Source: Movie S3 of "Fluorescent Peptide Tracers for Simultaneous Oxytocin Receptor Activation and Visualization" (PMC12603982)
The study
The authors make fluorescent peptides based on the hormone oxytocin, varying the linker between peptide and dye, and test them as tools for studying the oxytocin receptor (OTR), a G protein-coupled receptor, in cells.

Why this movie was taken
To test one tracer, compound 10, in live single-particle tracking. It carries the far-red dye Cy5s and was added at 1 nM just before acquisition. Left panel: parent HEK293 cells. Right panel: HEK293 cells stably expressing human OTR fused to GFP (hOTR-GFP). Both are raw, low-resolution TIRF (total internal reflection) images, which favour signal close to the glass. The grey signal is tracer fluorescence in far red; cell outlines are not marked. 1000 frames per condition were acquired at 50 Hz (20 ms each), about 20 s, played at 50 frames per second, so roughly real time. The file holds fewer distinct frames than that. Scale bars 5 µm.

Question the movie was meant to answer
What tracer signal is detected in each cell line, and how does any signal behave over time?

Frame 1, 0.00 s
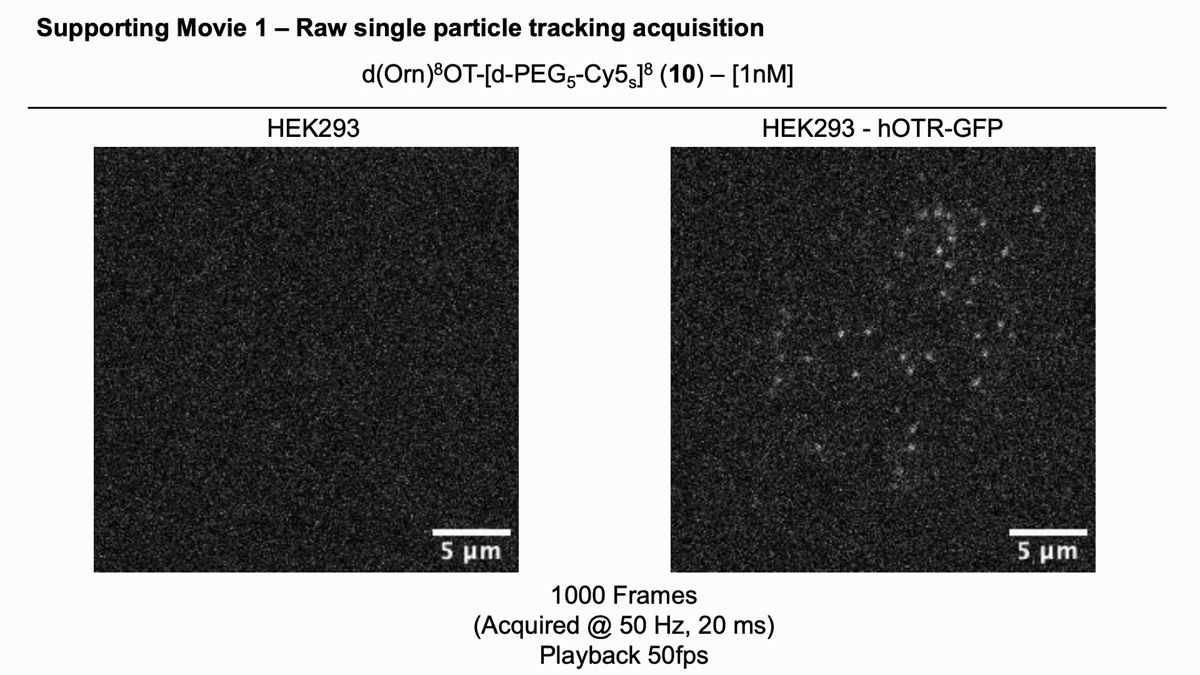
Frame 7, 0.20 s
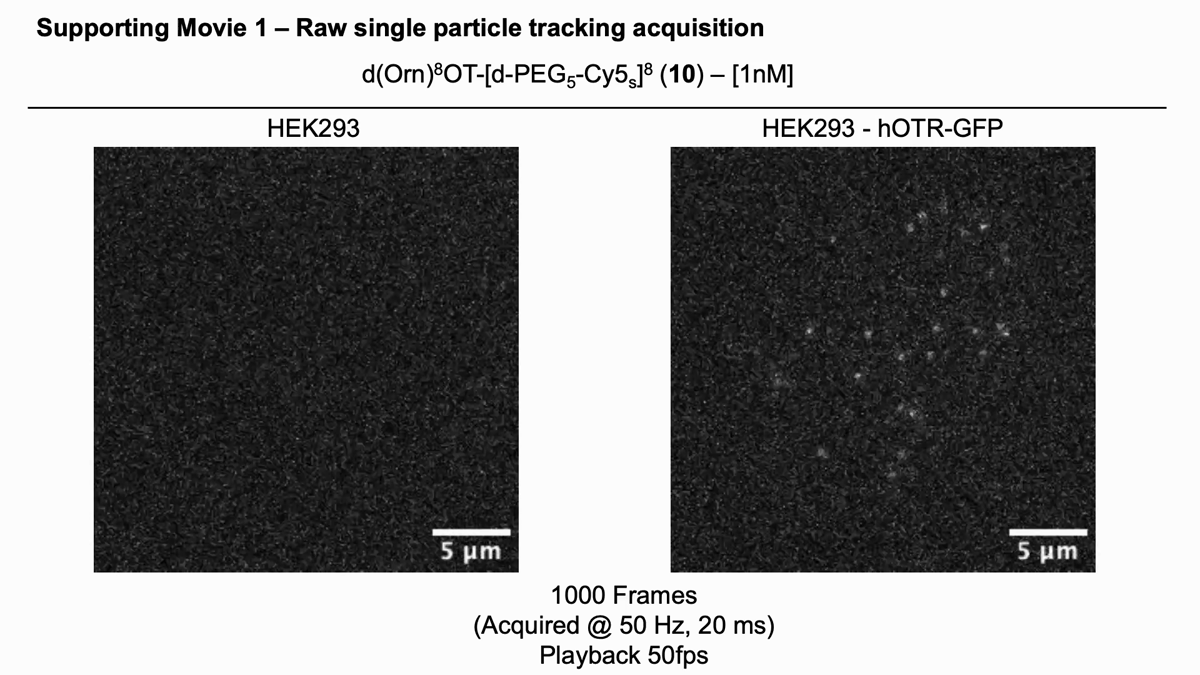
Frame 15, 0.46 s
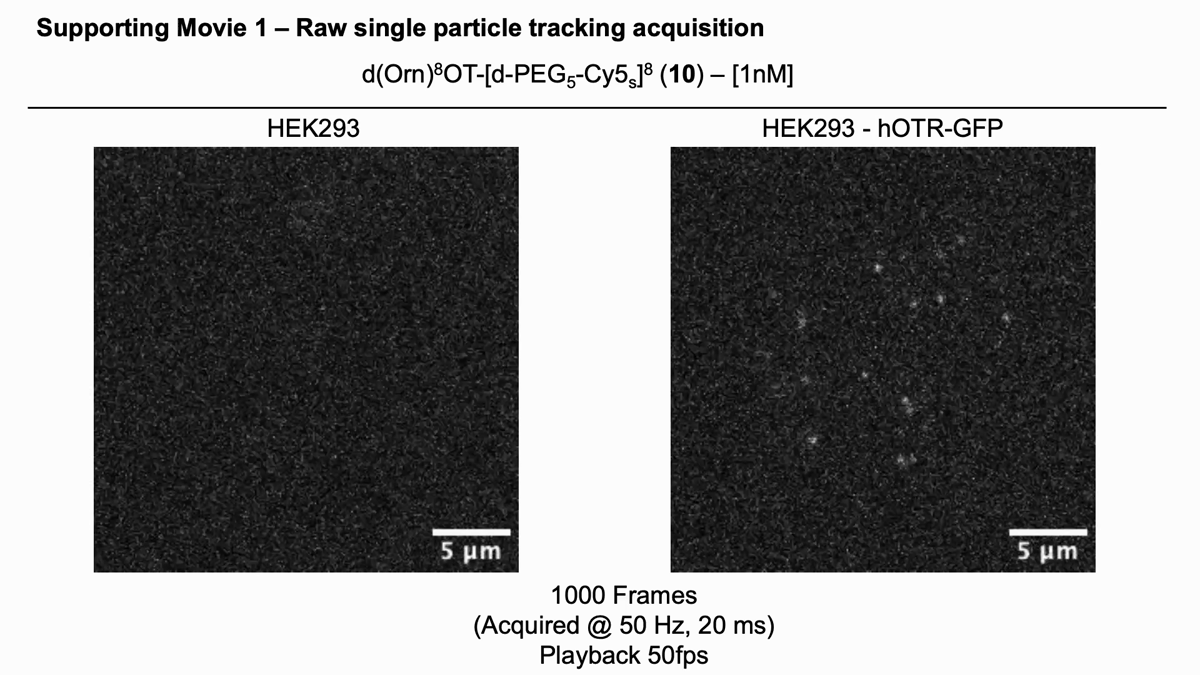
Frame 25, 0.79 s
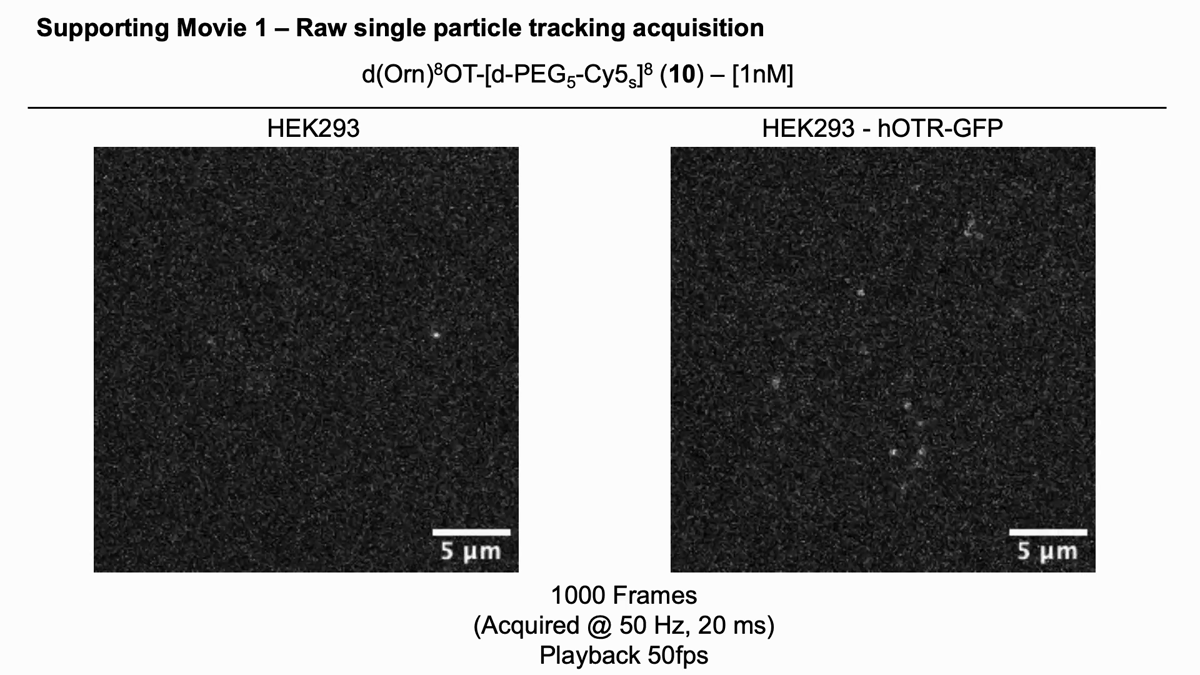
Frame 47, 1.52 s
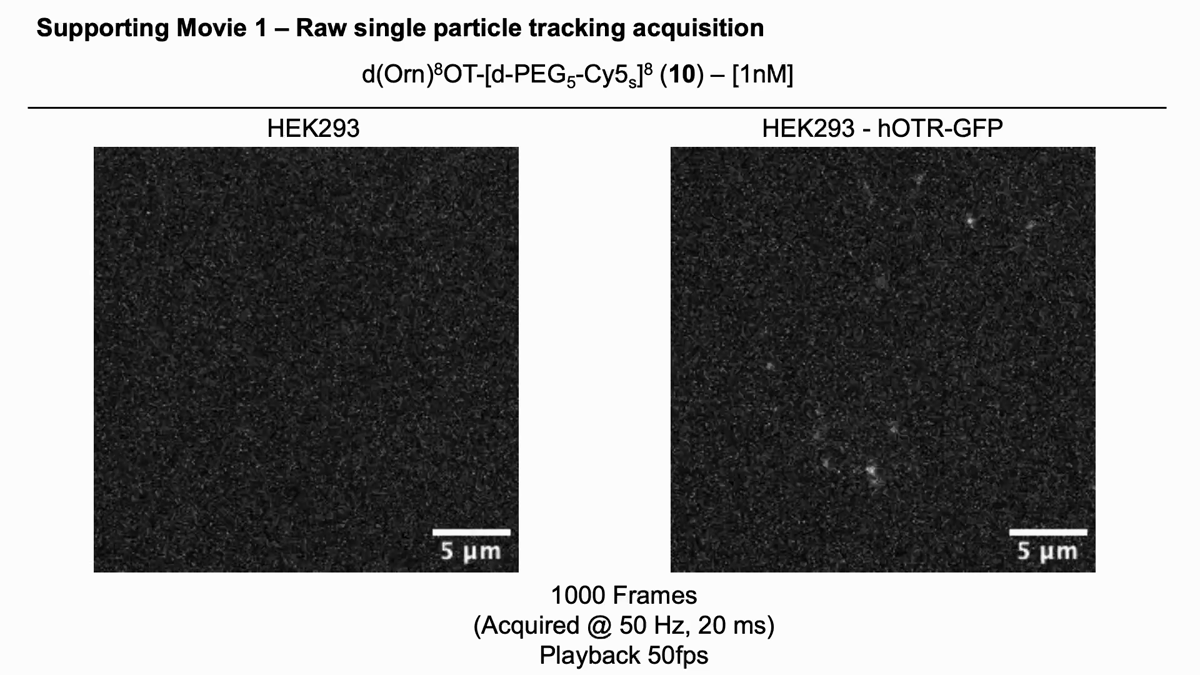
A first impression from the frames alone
Fixed, glass-like tracer outlives receptor-associated tracer by several-fold, which questions bleaching as the main loss. Seen: receptor-associated puncta usually last a few tenths of a second, while fixed spots persist for one to two seconds and sometimes about five (parent site from about 10.4 to 15.38 s; the spot outside the hOTR-GFP cell from 14.13 to 19.67 s). Some vanish in one step, as one or a few dyes would. Inference: the fixed spots carry the same dye and lie at or nearest the glass, where the evanescent field is strongest, so if they are single dyes, bleaching alone should not remove receptor-bound tracer sooner. Loss on the cell would then need dissociation, axial movement out of the TIRF layer, motion blur or an environment-dependent dark state. Aggregates, and the ease of noticing long fixed spots, are the main alternatives.

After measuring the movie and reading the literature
Stuck tracer outlasts cell tracer; cause unproven
In one movie, 30 motionless dye spots in the receptor-free recording stayed visible two to three times longer on average than tracer on one receptor-expressing cell, but a single start-up burst of spots that faded within about half a second suggests that light, more than unbinding, ended the signal on that cell.

What ends the signal cannot be settled from this file. The needed tests, a laser-power series and stuck and bound tracer under one light, cannot be run, and a substitute came out null: among 465 on-cell tracks, brighter ones did not disappear sooner.

A fluorescent tracer vanishes when it leaves its receptor, leaves the thin lit layer, or has its dye destroyed or darkened by light. The first reader saw stuck tracer outlast tracer on the receptor-expressing cell and doubted bleaching as the main loss.

The observation is partly right. Both five-second spots are real and switch on and off abruptly. With one rule for both panels, 30 fixed parent spots last 0.95 s on average, against 0.45 s for 71 immobile and 0.47 s for 295 mobile spots on the one hOTR cell. Beyond the detection cutoff the ratio is 2.8-3.0, or 2.3-2.4 without the longest spot. Synthetic spots show that tracking bias does not make this gap. Against it, medians are equal when all tracks of two or more points count, brightness-matched bins are mostly not significant, and the hOTR field holds only five fixed off-cell tracks, three at 0.2 s. The contrast is therefore a longer tail, between two separate recordings.

The step from there to "not bleaching" is not supported. The hOTR panel opens with 46 spots, falling to about 11.5 with a time constant of 0.4-0.5 s, at five of five detection thresholds. New tracks keep arriving at 39, then 48, then 35 per second, and the parent panel has no burst. If the film starts near light onset, tracer built up in the dark because loss was slower there, leaving at most about a third of loss to unbinding, axial escape or internalisation. That "if" is inference from one burst. Isolated spots are also 30-40% brighter in the first half second, so a light transient may add to the burst, though too little to make a four-fold excess. A 6 nM Ki also argues against sub-second unbinding, and equal lifetimes of immobile and mobile spots argue against blur. The authors say the dye bleached after a short time.

Why stray spots last longer is untested: different light in the parent recording, a different dye environment, or contaminants. Fig 7, enlarged, plots no durations. Immobile stray probe is a known nuisance in live-cell TIRF (PMC3774629); all that is left as new is the lifetime contrast for this tracer in one movie.

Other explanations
(a) Dissociation dominates on-cell loss (one of the finding's readings). For: parent fixed spots (n=30) live longer at similar brightness; lifetime does not follow brightness (n=465). Against: the burst; nanomolar Ki. 0.15.
(b) Axial exit, internalisation or blur. For: receptor does internalise. Against: peak internalisation takes 5-10 min; 71 immobile on-cell spots vanish as fast as mobile ones; injections show little motion bias. 0.05 as main loss.
(c) An environment-dependent dark state, which the finding also lists. Not separable from bleaching here; counted inside the light-driven explanation.
(d) The two recordings differ in light or focus, making parent spots last longer. For: contrast is between recordings; only 5 fixed off-cell tracks in the hOTR field. Against: similar signal-to-noise. 0.35 as contributor to the gap.
(e) Stray spots are aggregates or contaminant. For: no brightness-lifetime relation in parent spots either (rho 0.04, n=30). Against: similar brightness, abrupt on/off. 0.15 as contributor.
(f) Dye photostability depends on surroundings or orientation. Untested. 0.35 as contributor.
(g) Selection of memorable long spots. Partly true: medians equal without a mobility class.

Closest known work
PMC3774629 (opened, passages) is nearest: 14 dyes on one affibody in live-cell TIRF; dye stuck to substrate gives immobile single-molecule spots that distort tracking, and apparent bleaching constants differ between dyes (1.4 to over 40 s). Same: immobile stray probe beside mobile receptor-bound probe, with bleaching limiting observation. Different: it compares dyes, not one dye in two places; EGFR, not OTR. Left as new: only the fixed-versus-bound lifetime difference for this Cy5s tracer, from one movie.
PMC12603982 (source, opened): attributes brief visibility to bleaching, gives no lifetimes.
PMC3458086 (search result only, not opened): coatings against probe adhesion to glass.
PMC8295357 (search abstract only, not opened): bleaching limits tracking to a few seconds.
No paper was found that measures one Cy5 ligand on glass and on its GPCR under the same light; the search was 9 queries.

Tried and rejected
Repeated frames: none. Far background steady, but isolated on-cell spots are brighter in the first half second, so crowding does not explain that and a light transient is not excluded. First cell mask too loose, tightened. Mobility cut-offs 0.01-0.03 um2: difference kept at 4 of 4 (p 0.0016-0.011). Brightness bins: direction kept at 6 of 6, p<0.05 at 2 of 6. Dose test of lifetime against brightness: null. Literature searches for OT dissociation kinetics and cyanine bleaching by environment: no direct match.

